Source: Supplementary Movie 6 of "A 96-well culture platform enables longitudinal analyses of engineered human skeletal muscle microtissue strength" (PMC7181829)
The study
The authors embed primary human muscle progenitor cells from donor biopsies in a hydrogel, in silicone wells that each hold two flexible posts. The cells form a band of tissue between the posts, and the authors follow its structure, contraction and calcium signals, with and without drugs.

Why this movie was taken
It is part of the description of calcium handling in untreated tissues. The cells carry the calcium sensor GCaMP6f under the muscle-specific MHCK7 promoter (green, brighter when calcium rises). It is a widefield epifluorescence view of tissue in its well, listed as day 7 of differentiation, with no electrical or chemical stimulus described. The methods give 4X magnification, 11 frames per second, 37 °C and 5% CO2 for calcium movies. No clock or scale bar is visible in the two frames checked, and playback speed is not stated. Those frames, the first and last, differ in tissue outline and overall brightness, so the file may join more than one clip or tissue; this is unsure.

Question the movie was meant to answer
Without applied stimulation, does the calcium signal in the tissue change over time, and if so, where and how?

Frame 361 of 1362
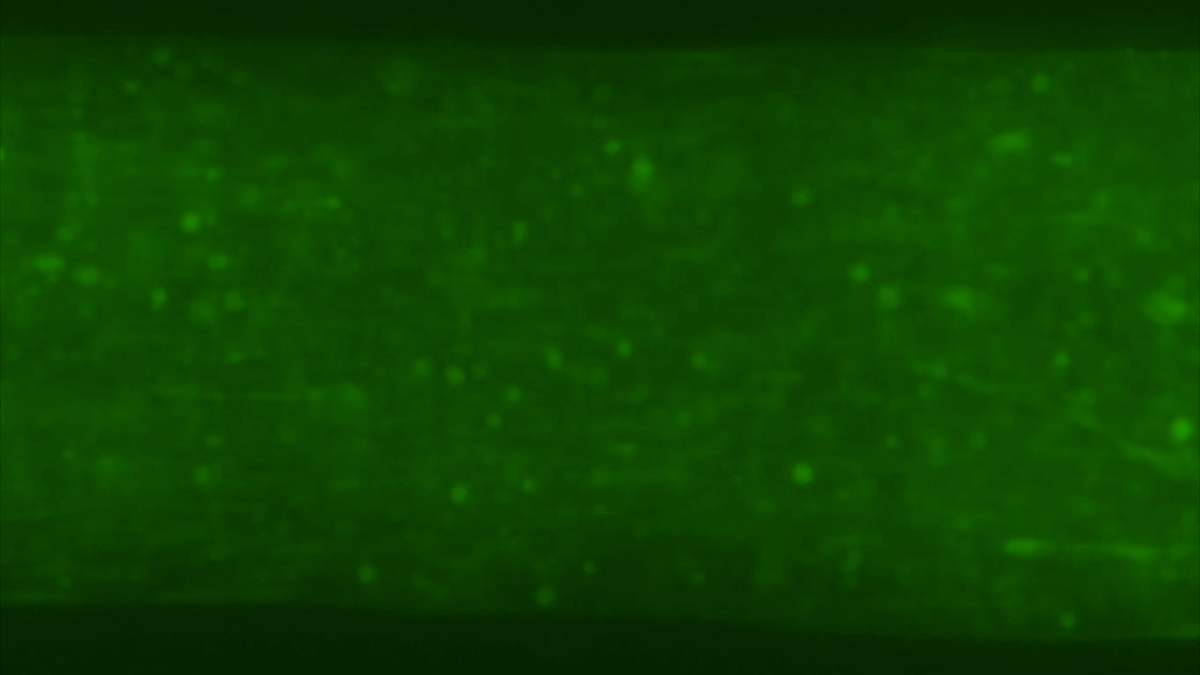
The tissue is a band of human myotubes, multinucleated fibres made by fusion of donor muscle progenitors and aligned in hydrogel by tension between two posts. In skeletal muscle generally, an action potential spreads along the membrane and into the T-tubules, where the voltage sensor Cav1.1 opens RyR1 channels. The sarcoplasmic reticulum then releases calcium, the fibre contracts, and SERCA pumps the calcium back. These myotubes have no motor nerve, and no stimulus is described, so the movie asks whether they raise calcium on their own, and whether single fibres do so independently or the whole band does so together. Cultured myotubes can fire spontaneously, but their coupling machinery is often immature at this age.

Here most of the tissue gives a low, diffuse GCaMP6f signal, with faint streaks along the band's long axis that fit aligned myotubes blurred together through its depth. That would suit mostly resting fibres, though one frame cannot separate low calcium from low sensor expression. One fibre segment near the lower margin is brighter than its neighbours, through higher calcium or more sensor. The scattered round bodies are probably unfused or dying muscle cells, whose steady brightness, if confirmed, would not count as signalling.

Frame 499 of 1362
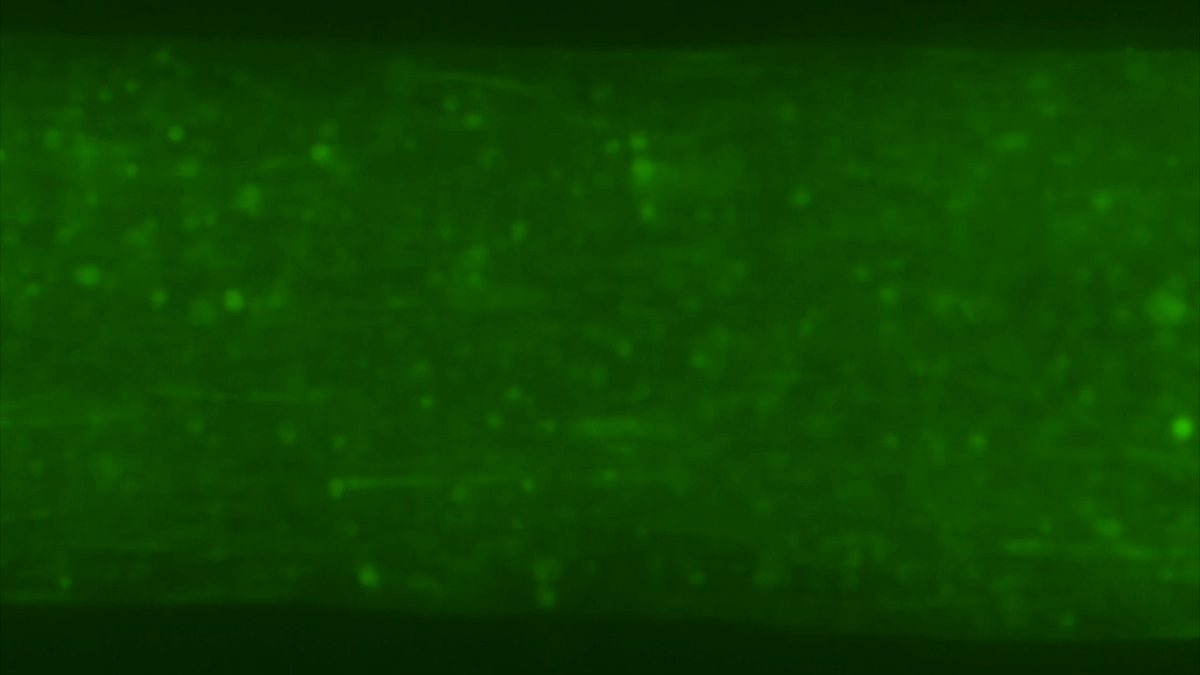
Individual myotubes are raising and clearing calcium mostly on their own schedules, while the band's mean GCaMP6f signal stays within about 1% and its outline barely moves. The bright fibre near the lower margin fades until frame 448, flares again by 466 and is dimming by 499, so its signal reflects changing calcium rather than just more sensor. Its neighbour rises at 379, peaks at 397 and is dim by 430, and the next fibre along the margin follows the same course; the two may be coupled, be branches of one myotube, or coincide by chance. An oblique fibre then lights along most of its visible length at 430 and fades by 499, when other fibres are lit elsewhere. This staggered order argues against a trigger shared by the whole band. Sporadic firing or spontaneous store release through RyR1 could start the rises, with SERCA probably helping clear them; each image is held for about 17 frames, too coarse to tell which, or to see spread along a fibre.

Many round cells also brighten and dim independently rather than staying steady: those are probably living, unfused muscle cells with their own calcium transients.

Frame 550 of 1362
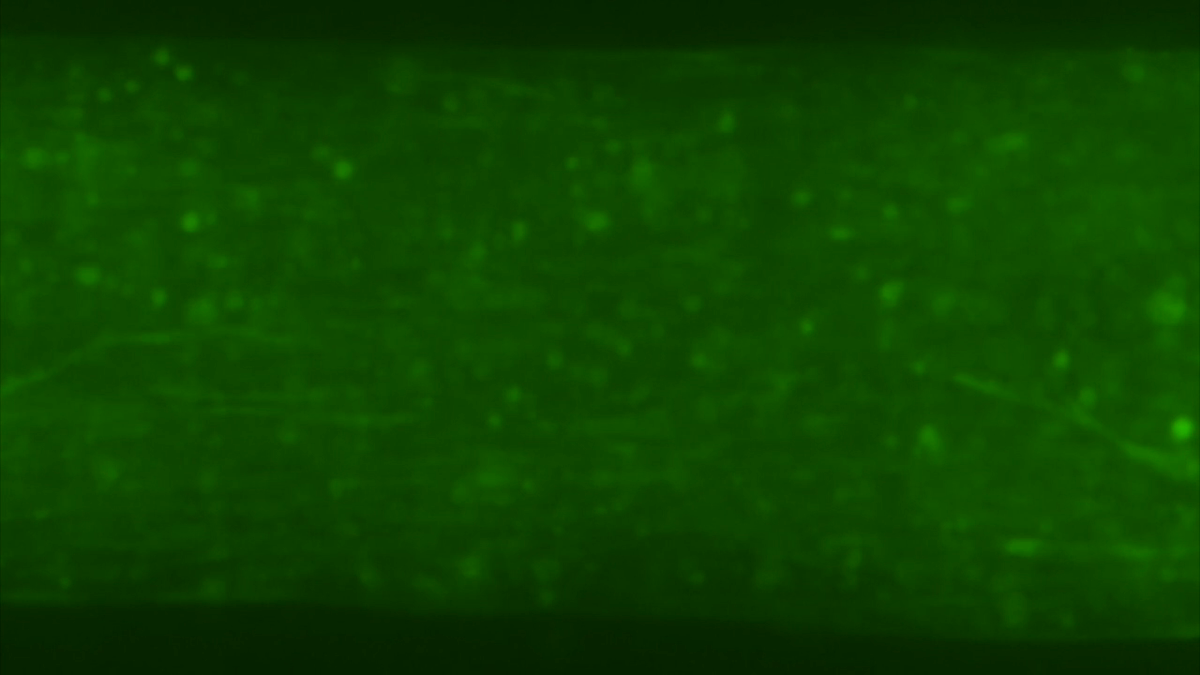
Single myotubes keep firing calcium transients out of step across the band, and the clearest one involves the whole visible length of its fibre. A bent myotube not distinguishable at frame 499 is faintly lit throughout at 517, brightest at 535 and dimmer by 550. Whole-length release would suit a membrane action potential; in cultured rat myotubes field potentials travel at 150–200 cm/s [PMC5095645], which would cross the fibre within one held image. A fast wave of store release could look the same at this sampling. A thin fibre beside it follows the same three steps, by coincidence or perhaps local coupling.

The distant oblique myotube that lit at 430 lights again at 550 along the same extent, so its stores have probably refilled in between. The fibre near the lower margin does not repeat as a unit: one end brightens at 517 and the other at 550, which would suit local release or two cells in line. The band's edges stay put, suggesting that scattered activity sums to little force.

Most round cells also keep switching. One stays bright throughout, and since it had dimmed around 415 and risen by 448, sustained calcium (perhaps a failing cell) explains it better than abundant GCaMP6f alone.

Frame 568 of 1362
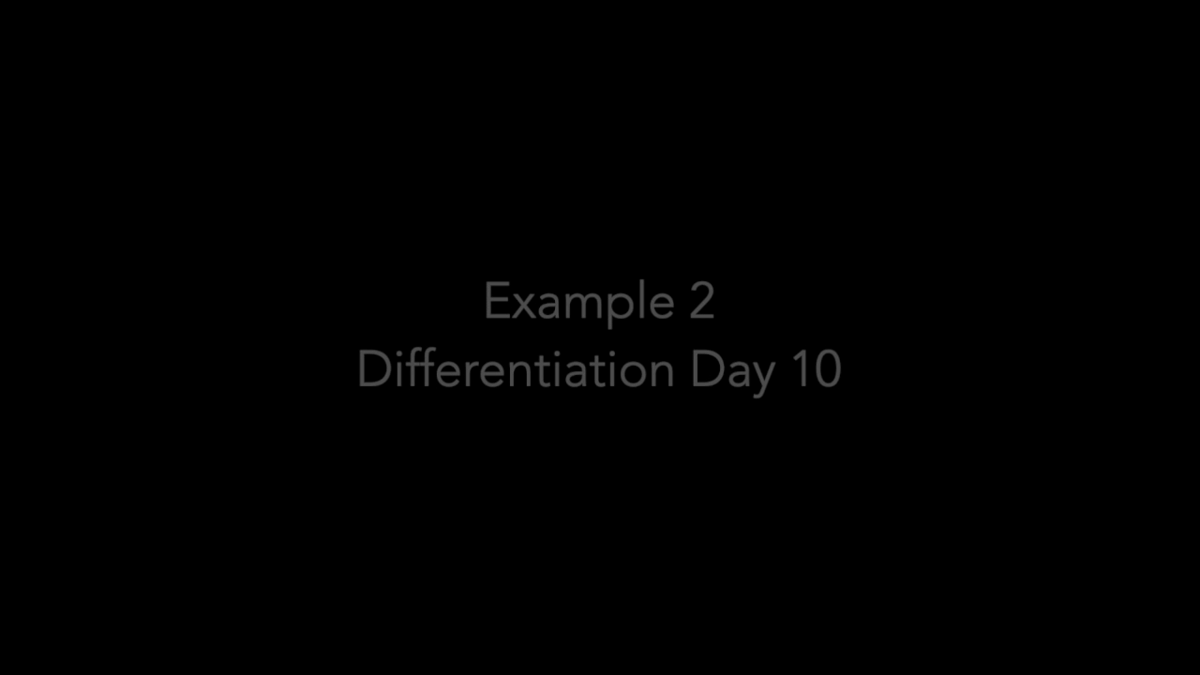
The first recording ends with its myotubes still active out of step: its last image, held from frame 550 to the cut, leaves the oblique myotube and the fibre near the lower margin lit. Because that image does not change, their calcium clearance is not seen, and the round cell's lasting brightness gains no further support. No tissue-wide calcium rise appeared in any image of this clip.

The title card now introduces a second example at differentiation day 10, so the disappearance of signal is an edit, not a loss of calcium or sensor. The listed day 7 belongs to the first clip, whose own opening card gives that day, and cannot apply to the whole file.

In cultured muscle generally, further differentiation strengthens sarcomeres and the junctions that couple Cav1.1 to RyR1 [PMC5756430], so day 10 fibres might give stronger or more coordinated transients. The card does not say whether this is the same tissue, and a brighter baseline could simply mean more GCaMP6f, so timing within the new clip will be the safer guide.

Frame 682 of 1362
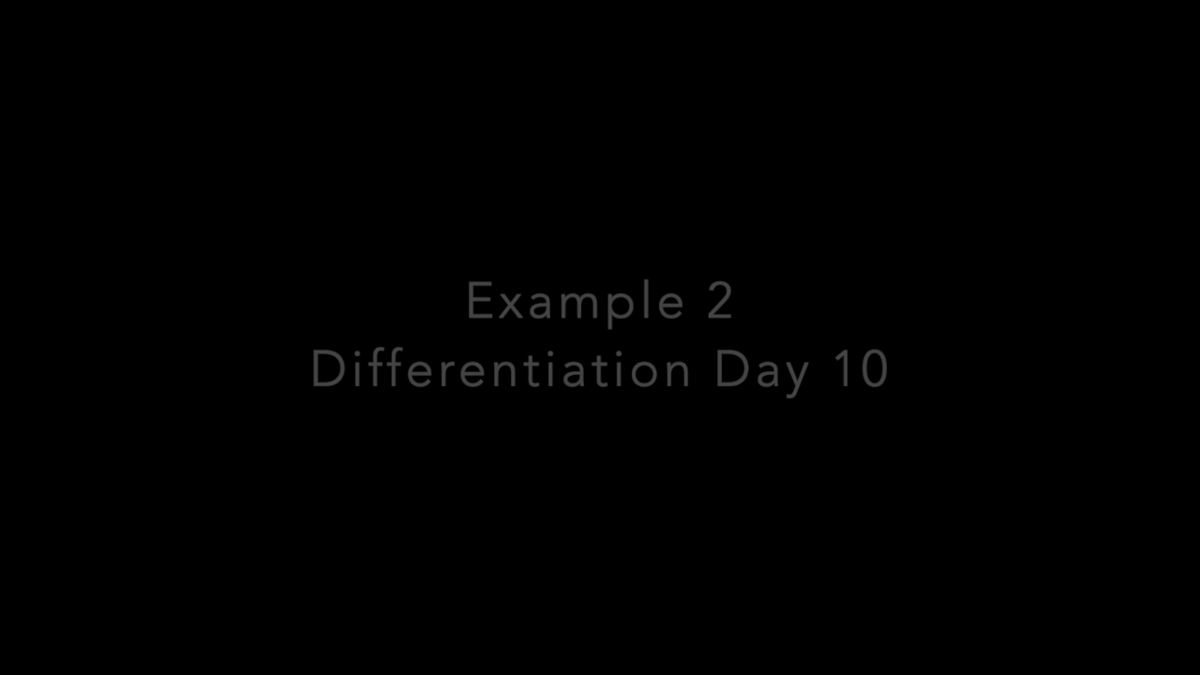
No muscle is in view from frame 568 to frame 682: only the day 10 title card appears and fades, so this stretch says nothing about calcium in either tissue. It is an edit rather than a silent period, and the state of the day 10 myotubes at the start of their clip cannot be inferred from how the first clip ended.

The next frames can test whether older fibres still act alone. If single myotubes light out of step again, each is probably still generating its own release, as in the first clip. If many fibres rose together, that would point to a shared trigger or to coupling between them, and a shift of the band along its axis at the same moment would suggest that the calcium was producing summed force.

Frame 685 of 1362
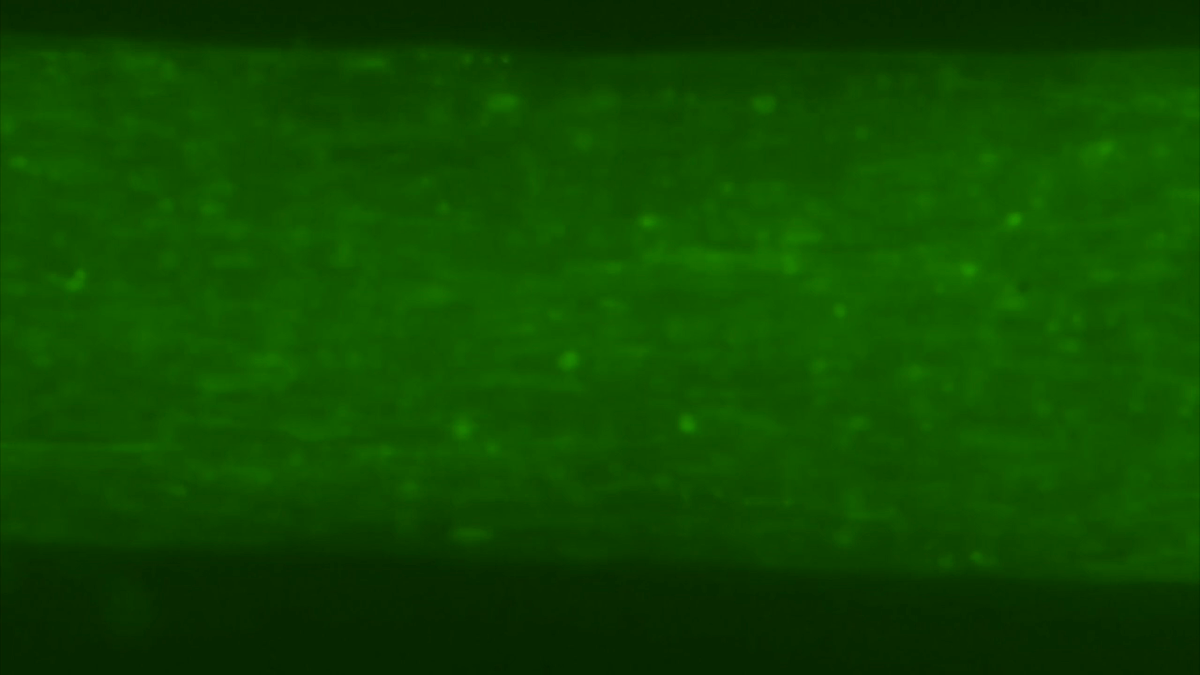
The day 10 band opens with no fibre strongly lit along its length, which would fit myotubes mostly at rest with calcium held in their stores. GCaMP6f gives a diffuse glow across the whole band, finely streaked along the long axis. The myotubes therefore appear aligned along the line of tension between the posts, packed and blurred together through the depth. The modest glow outside the tissue means that part of this baseline is probably background, so it cannot be read as resting calcium or compared directly with the first clip.

Two elongated segments stand out slightly, a thin fibre near the lower margin and a short stretch mid-band. Either could be in a transient or simply carry more sensor or lie closer to focus. Scattered round cells are brighter, probably unfused muscle cells like those that switched on and off in the first clip. With the tissue only just in view, no calcium rise or movement can be claimed yet; this frame is the reference for both.

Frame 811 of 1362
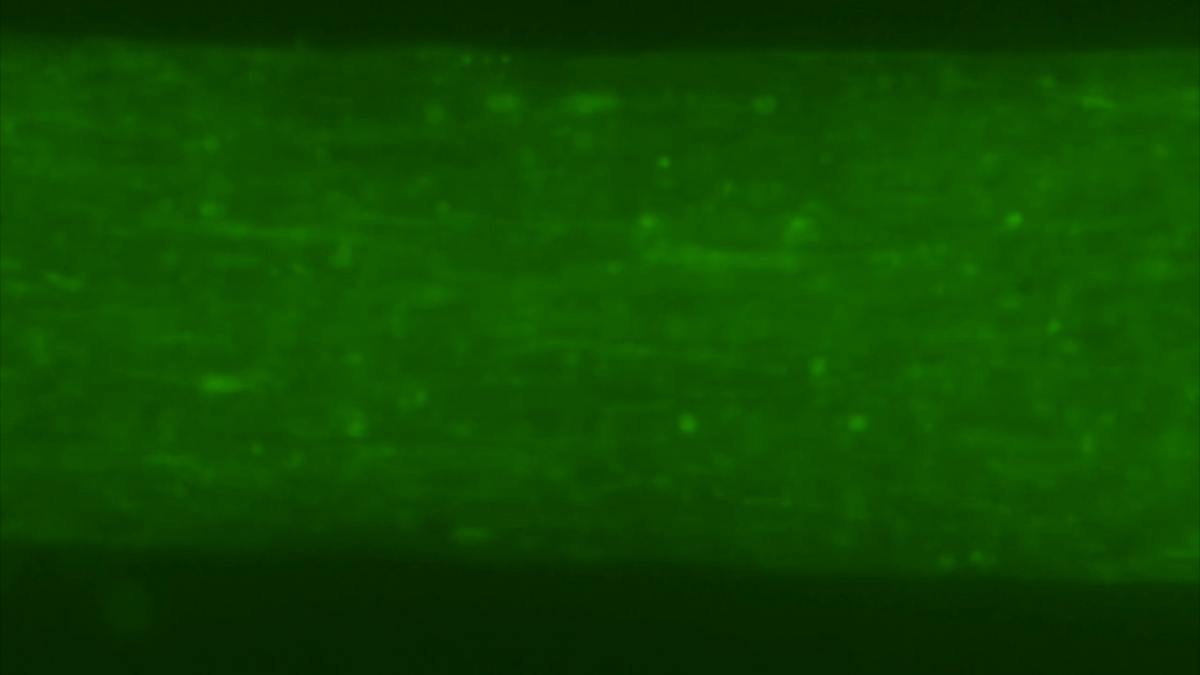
The day 10 myotubes are also firing out of step, so the fibres in view in this older tissue are not under a shared rhythm. The thin fibre near the lower margin dims between frames 703 and 721, so its earlier brightness probably reflected a calcium rise. A short oblique segment and a distant fibre near the lower margin both light at 739 and fade from 775, probably as SERCA clears their calcium; an oblique myotube near the upper margin lights at 757, and a long thin myotube elsewhere at 793. The mid-band stretch stays visible throughout, which fits abundant sensor or sustained calcium.

A short, elongated cell glows along its length at 757, becomes nearly three times brighter at one end at 775, with only a slight fall at the other, and is still fading at 811. Local store release could explain this, as could a second cell overlapping that end; shortening that concentrates GCaMP6f is less likely to give so large a step. Round cells switch separately too, including one near the upper margin that jumps at 739 and decays by 793. The band's edges hold still, so these scattered releases produce no visible summed contraction.

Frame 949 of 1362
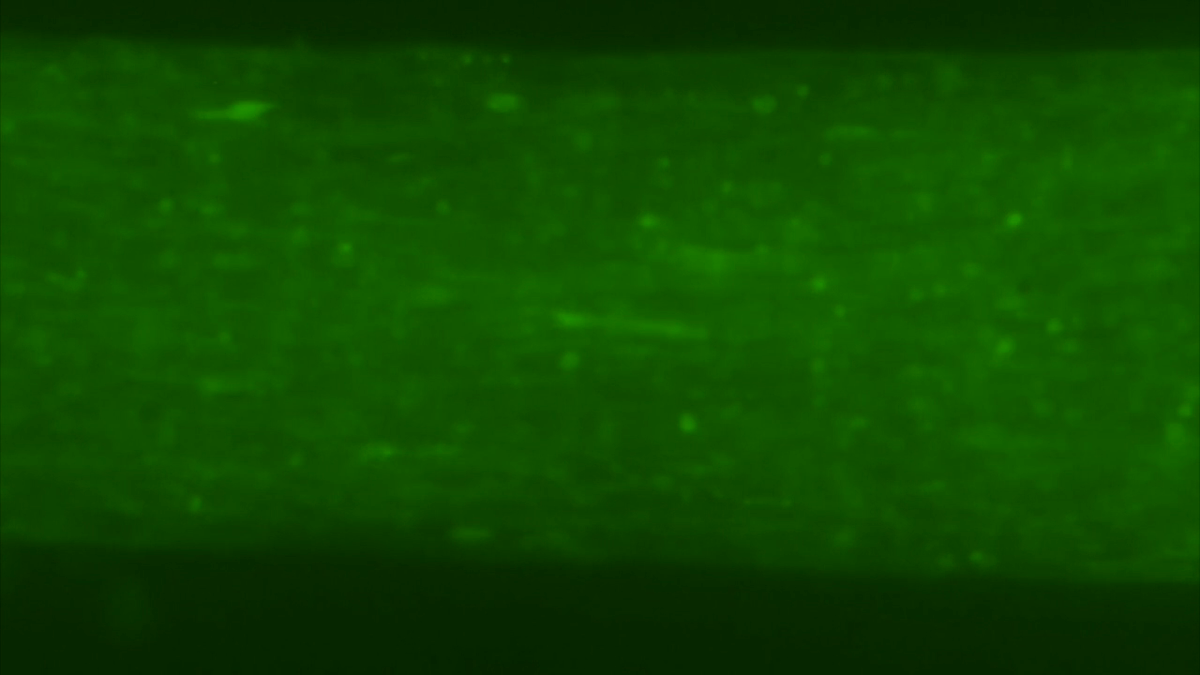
The day 10 muscle cells go on firing independently, most with a quick rise and a slower decay. A long fibre near the lower margin lights at frame 826, is fading at 844 and is faint by 862, when a short spindle-shaped segment mid-band flares and then declines gradually. The oblique myotube near the upper margin, lit at 757, lights again at 862 and 880 along a similar length, so it has probably refilled its stores. A thin mid-band myotube lights along much of its visible length at 934, as does a spindle-shaped cell far from it near the upper margin. The shared onset could be chance.

The round cell near the upper margin rises at 826, decays to 880 and peaks again at 916; with its earlier jump at 739 this makes three events about 90 frames apart, as if it were releasing at a regular interval. A mid-band round cell jumps at 898 and decays by 949. Such decays resemble those of the elongated segments, so they give no sign that unfused cells clear calcium differently.

The mid-band stretch I called visible throughout fades after 857, so calcium probably contributed to its brightness, not abundant sensor alone. The band's edges stay still, again without visible summed contraction.

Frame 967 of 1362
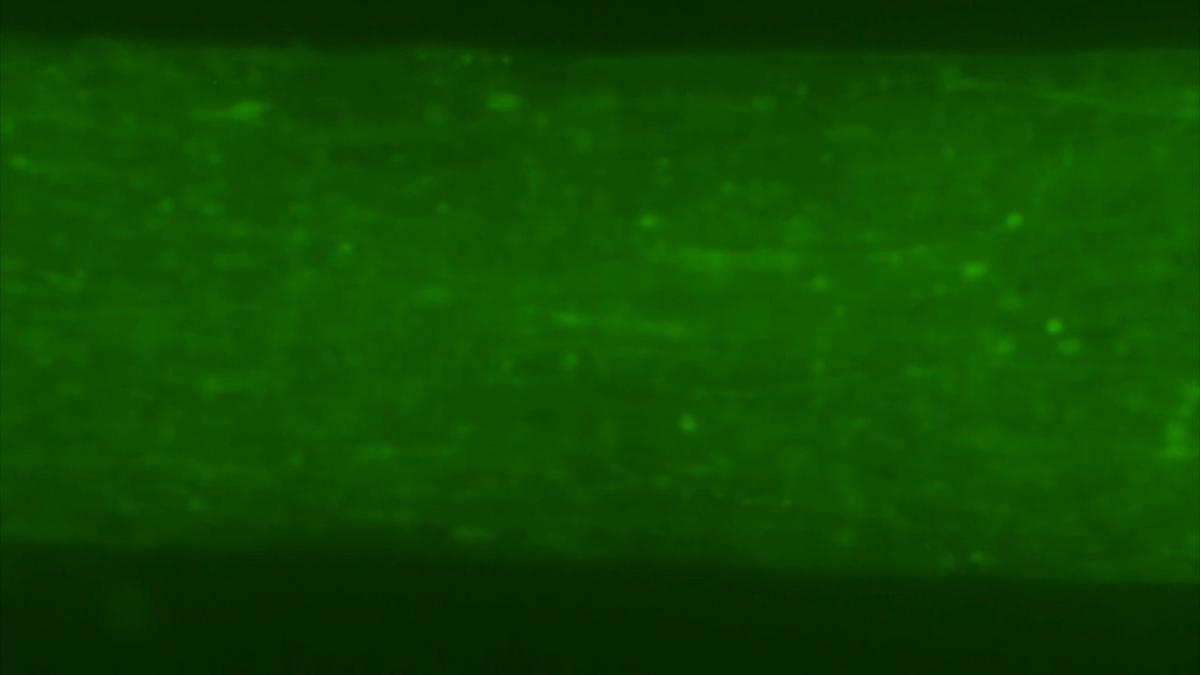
The day 10 muscle cells are still releasing and clearing calcium separately: some return toward baseline in the same step in which others rise. Between frames 964 and 967 the thin mid-band myotube and the spindle-shaped cell near the upper margin dim, probably as SERCA refills their stores. The oblique myotube near the upper margin lights along its visible length for the third time, after 757 and 862, which would suit repeated excitation of the same membrane with full recovery between events. The mid-band stretch also brightens again, further evidence that its signal follows calcium. Several round cells rise too, including two neighbours, one of which had already flared at 757, perhaps by local coupling or chance. Other round cells hold steady, so a focus or illumination shift is unlikely to explain the changes.

The abruptness is not evidence of synchrony, because one image is held from 949 to 964, as every image in this clip is held for 15–18 frames; shared onsets are only as precise as those steps. The band's edges stay still, so no summed contraction is visible.

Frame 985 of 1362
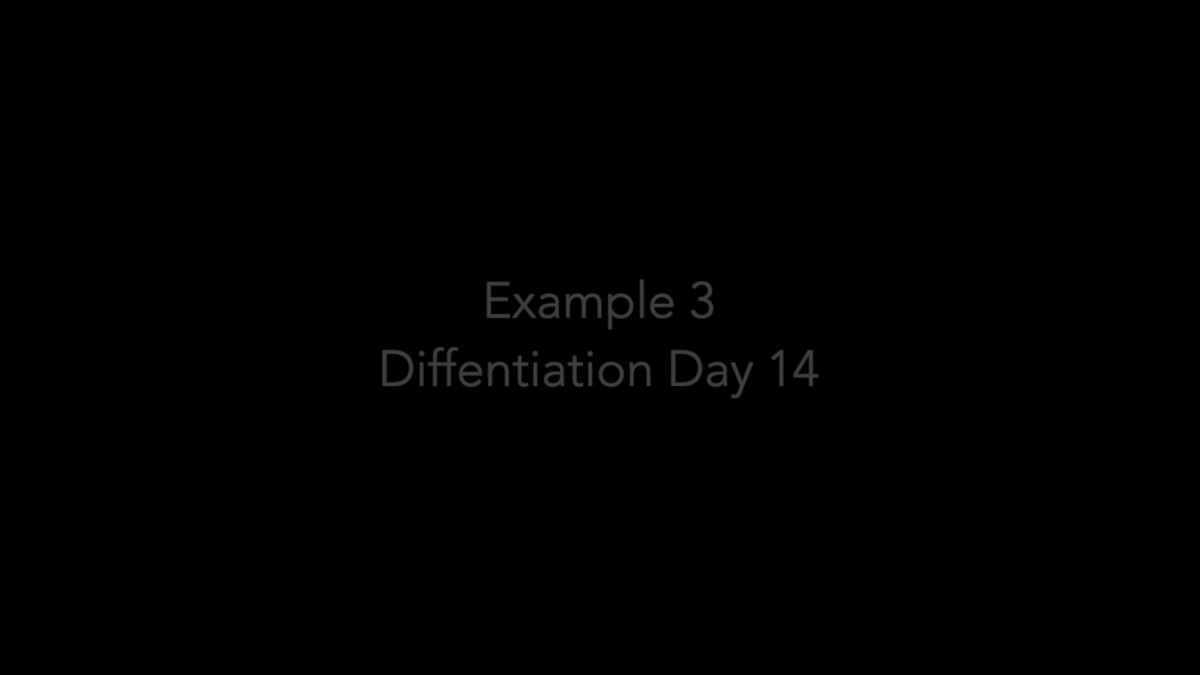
The day 10 muscle cells are last seen still out of step at frame 967, with an oblique myotube and several round cells lit, and no tissue-wide calcium rise appeared in the sampled frames of that clip. The signal is then lost to an edit, as a title card introduces a third example at differentiation day 14, so neither calcium clearance nor silence can be inferred.

Four more days could change the activity in either direction. In developing muscle generally, T-tubules and the sarcoplasmic reticulum become better organised, which favours fast release along a whole fibre, whereas gap junctions between muscle cells tend to be lost, which would keep fibres independent. A stabler resting membrane potential could also make spontaneous firing rarer. The card does not say whether this is the same tissue, so any difference could reflect the sample rather than age.

